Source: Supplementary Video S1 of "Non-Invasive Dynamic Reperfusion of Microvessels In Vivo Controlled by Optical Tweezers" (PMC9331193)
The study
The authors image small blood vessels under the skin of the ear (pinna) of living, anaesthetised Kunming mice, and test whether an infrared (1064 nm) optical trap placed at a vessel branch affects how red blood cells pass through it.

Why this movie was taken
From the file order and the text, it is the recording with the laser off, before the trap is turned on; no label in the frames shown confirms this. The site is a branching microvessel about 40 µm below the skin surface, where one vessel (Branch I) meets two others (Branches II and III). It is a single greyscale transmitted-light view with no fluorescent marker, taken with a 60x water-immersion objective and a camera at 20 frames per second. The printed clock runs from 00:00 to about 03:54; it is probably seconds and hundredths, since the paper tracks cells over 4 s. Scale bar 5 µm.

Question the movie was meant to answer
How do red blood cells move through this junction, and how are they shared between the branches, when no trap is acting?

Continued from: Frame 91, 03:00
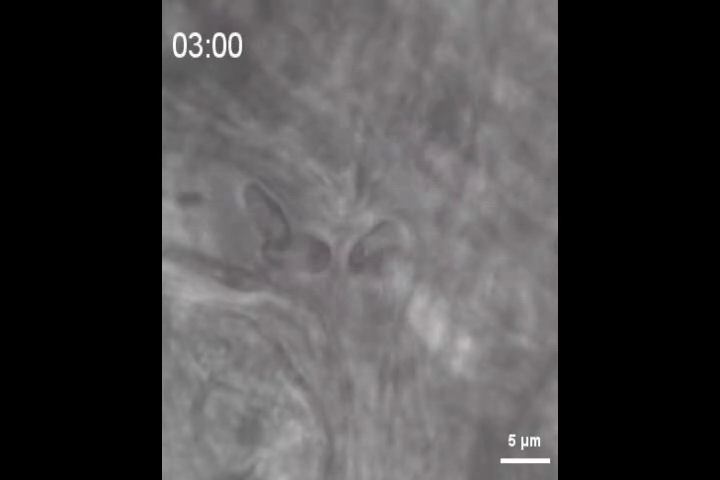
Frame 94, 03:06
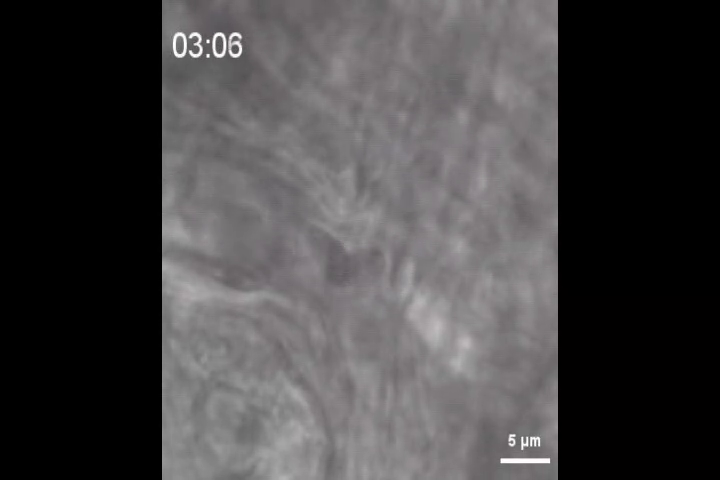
The junction draws its arched lead cell and the lower cell beneath it across the mouth while the next two cells crowd beneath the apex. By 03:03 they form a nearly upright line about 7–8 µm long, the upper part at the upper-right outlet and the lower part at the lower entrance, with a narrow gap between. By 03:06 only a narrow streak remains, its lower end about 3 µm higher. The outlet stream is therefore probably pulling up the lower-wall cell as well, so dipping into the lower entrance does not commit a cell to that branch. One cell with a lagging end could look similar, and the full exit is unresolved.

The rounded follower's front advances about 3.5 µm by 03:03 (70 µm/s). The oblique cell catches up along the apex wall, and together they probably make the two-lobed profile at 03:06; one cell folded over the apex could look similar.

The diffuse shadow in the outlet moves about 2.5 µm by 03:03 (50 µm/s). In the lower branch the thin profile has slipped another 3 µm or so since 02:54 (near 15 µm/s), and no red cell follows it down.

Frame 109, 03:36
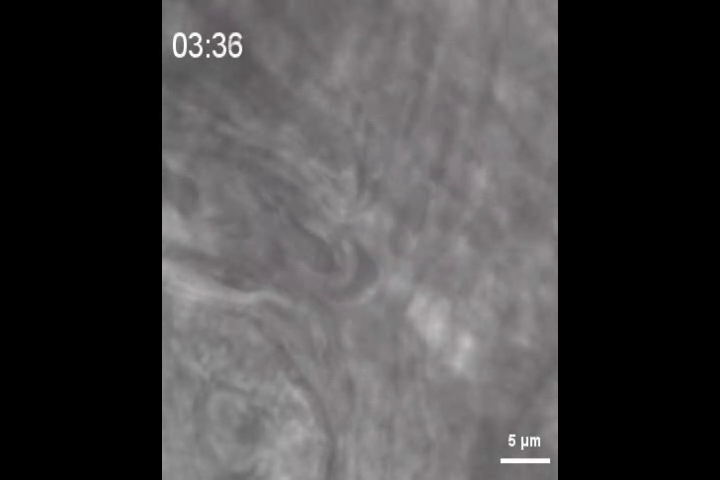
The junction clears two groups of red cells into the upper-right branch in 0.5 s and takes in a third. The two crowded cells of 03:06 turn up together, at 03:12 as a dome with a bar-like cell inside it, and move about 2 µm toward the outlet by 03:15 (roughly 50 µm/s); both are in the outlet by 03:21. A separate slender body, comma-like at 03:15, arrives along the lower wall and fades at the mouth by 03:18, its exit unresolved.

The next pair enters as rounded discs, the front one at about 70 µm/s. By 03:33 they are probably the two slender cells in the outlet and its mouth, turned edge-on or folded by the narrowing stream.

At 03:36 a crescent, convex downstream, lies beneath the apex with an elongated cell's nose in its hollow. Faster central flow probably bows it while the apex slows one edge; a push from behind or overlap could contribute.

The lower branch keeps draining slowly. The thin profile runs down it and is lost near the edge of view by about 03:24, and a second narrow body, 3–4 µm long, appears in the branch at 03:12 and probably leaves by 03:33, at roughly 25–30 µm/s. Both are too small to be clear red cells, so they may be platelets or red cells edge-on.

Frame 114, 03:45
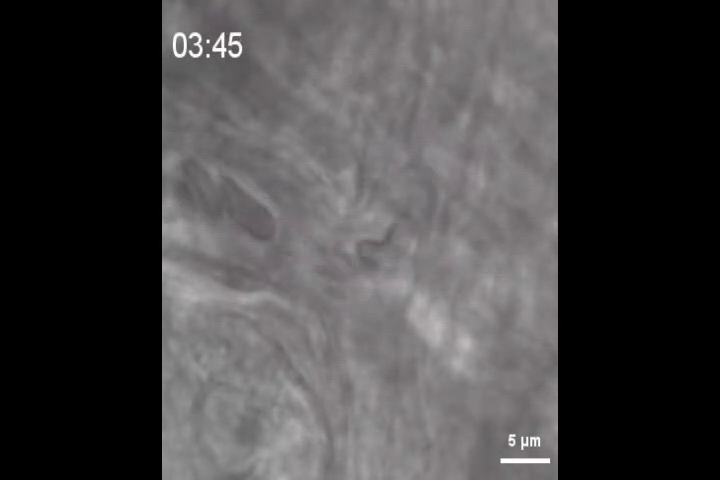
The elongated cell that sat in the crescent's hollow now rounds the apex itself, going through three shapes in 0.15 s. By 03:39 it is a club, its rounded head about 2 µm farther on and its tail thinning along the apex wall, so the wall probably holds back that edge while the stream carries the head. By 03:42 it drapes under the apex, and by 03:45 it is a creased zigzag with one limb reaching into the upper-right mouth. The membrane is probably buckling as the cell turns, although a tilting disc could add to this.

The crescent separates ahead of the club, confirming two cells, and fades as it unbends or tilts. It is probably the curved, slender profile in the upper-right outlet at 03:45, roughly 9 µm on (about 60 µm/s), though the steps between are unresolved.

Upstream, two slanted cells arrive close together, the leader at 55–60 µm/s. No cell visibly descends.

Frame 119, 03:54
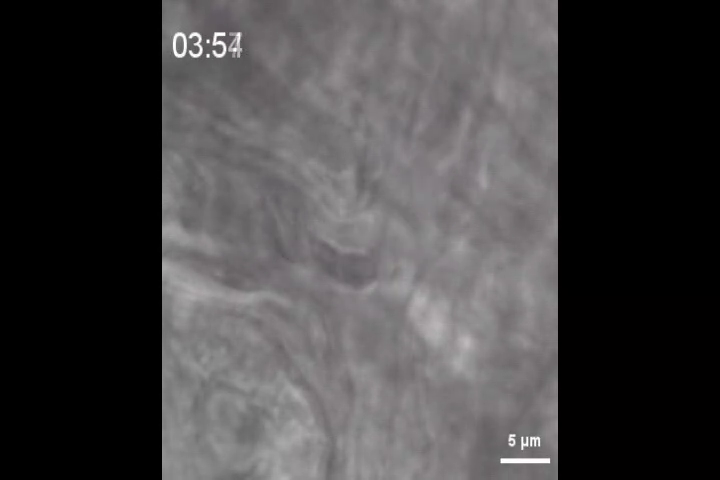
The junction finishes as it has mostly run: cells leave by the upper-right branch while the left vessel supplies the next. The zigzag cell unfolds as the outlet stream takes it, part of a long streak in the mouth at 03:48 and probably the dark oval about 10 µm from its start by 03:51 (near 100 µm/s), then about 4 µm farther at 03:54 (80 µm/s). Its crease was therefore brief, though the crescent ahead could be confused with it.

The first slanted cell reaches the apex at 65–85 µm/s and broadens into a half-moon about 6 µm wide, its hollow side against the apex, probably moulded by wall and stream. The cell behind lags, opening a plasma gap. The clock then stalls, so the half-moon's stillness is no arrest.

A small striated body about 3 µm across comes in along the lower wall at 03:45 and slows as it crosses the lower mouth by 03:51, as expected where the streams part. It may be a platelet or a red cell at another depth. Since 00:54 about twenty cells have turned upward and one red cell has been followed fully down the lower branch, so the split is strongly upward.

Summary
This dermal junction works as a feed and divide. The left vessel delivers red cells in bunches separated by plasma, and nearly all the cells I could trace turn beneath the branch apex into the upper-right vessel. The lower branch is a second, much slower outlet. The clock counts sixtieths, so the movie lasts about 3.9 s. Cells crowd at the junction from 00:00 to about 00:48, but each cluster clears, so crowding is transient. From 00:54 to 02:09 about nine cells turn upward, while one notched cell enters the lower branch at 01:12, creeps at about 8 µm/s until 01:27, then speeds up to nearly 20 µm/s and runs out of view by 02:09. New groups follow from 02:15 to the end, when a half-moon cell sits against the apex. Cells approach mostly at 40–70 µm/s, and many move at 50–100 µm/s in the upper outlet. They bend, crease and lengthen as they turn, probably because their flexible membranes yield to wall and shear, although tilting discs could explain part of this.

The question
The movie answers this for most of its length. Red cells arrive from the left vessel singly, in pairs and in trains, round the apex and leave mainly upward without lasting blockage. The clearest sequences are 00:54–01:27, 02:30–02:54 and 03:33–03:54. From 00:54 on, roughly twenty red cells go up and one goes down; earlier cells also leave upward, but are too crowded to count. The count is approximate, because cells move several micrometres between frames, overlap and may travel out of focus. A few small, narrow bodies also drift down the lower branch at about 15–30 µm/s, and whether they are red cells is unclear. At a diverging branch, red cells are known to prefer the daughter with the higher flow (PMC11480766), which fits this unequal sharing. These frames carry no branch labels and no trap mark, whereas the companion Video 2 of the same junction has a cross-hair there; this fits the laser being off. A trap effect needs that matched recording.

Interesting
First, cells fold against the apex as crescents, J shapes and zigzags, then unfold within about 0.05–0.2 s (02:45–02:48, 03:36–03:48). The apex may hold back one edge while the stream pulls the other. Confidence is moderate, because tilt could mimic folding. Faster imaging of membrane-labelled cells, with some chemically stiffened, would test it.

Second, the two touching cells of the V at 01:06 part company: the one on the far side goes up and the one from the lower wall goes down. Another lower-wall cell dips into the lower entrance at 02:57 and is probably pulled up again by 03:06. The dividing streamline may therefore lie close to the lower wall, and cells near it linger. Stiffened cells linger less at branches in vivo (PMC13351919). Confidence is moderate; tracer particles and focal stacks could map the flow.

Third, cells arrive in bunches with plasma gaps between them (01:24, 02:09, 03:06). The gaps lie 0.7–1 s apart, longer than a heartbeat in anaesthetised mice (about 350–390 per minute, PMC9185494), so the heartbeat alone is an unlikely cause. Upstream branching, faster cells catching slower ones, or breathing remain possible. Bunching itself is fairly clear; its cause is unknown. Longer recordings with simultaneous breathing and heart signals and upstream imaging could separate these.

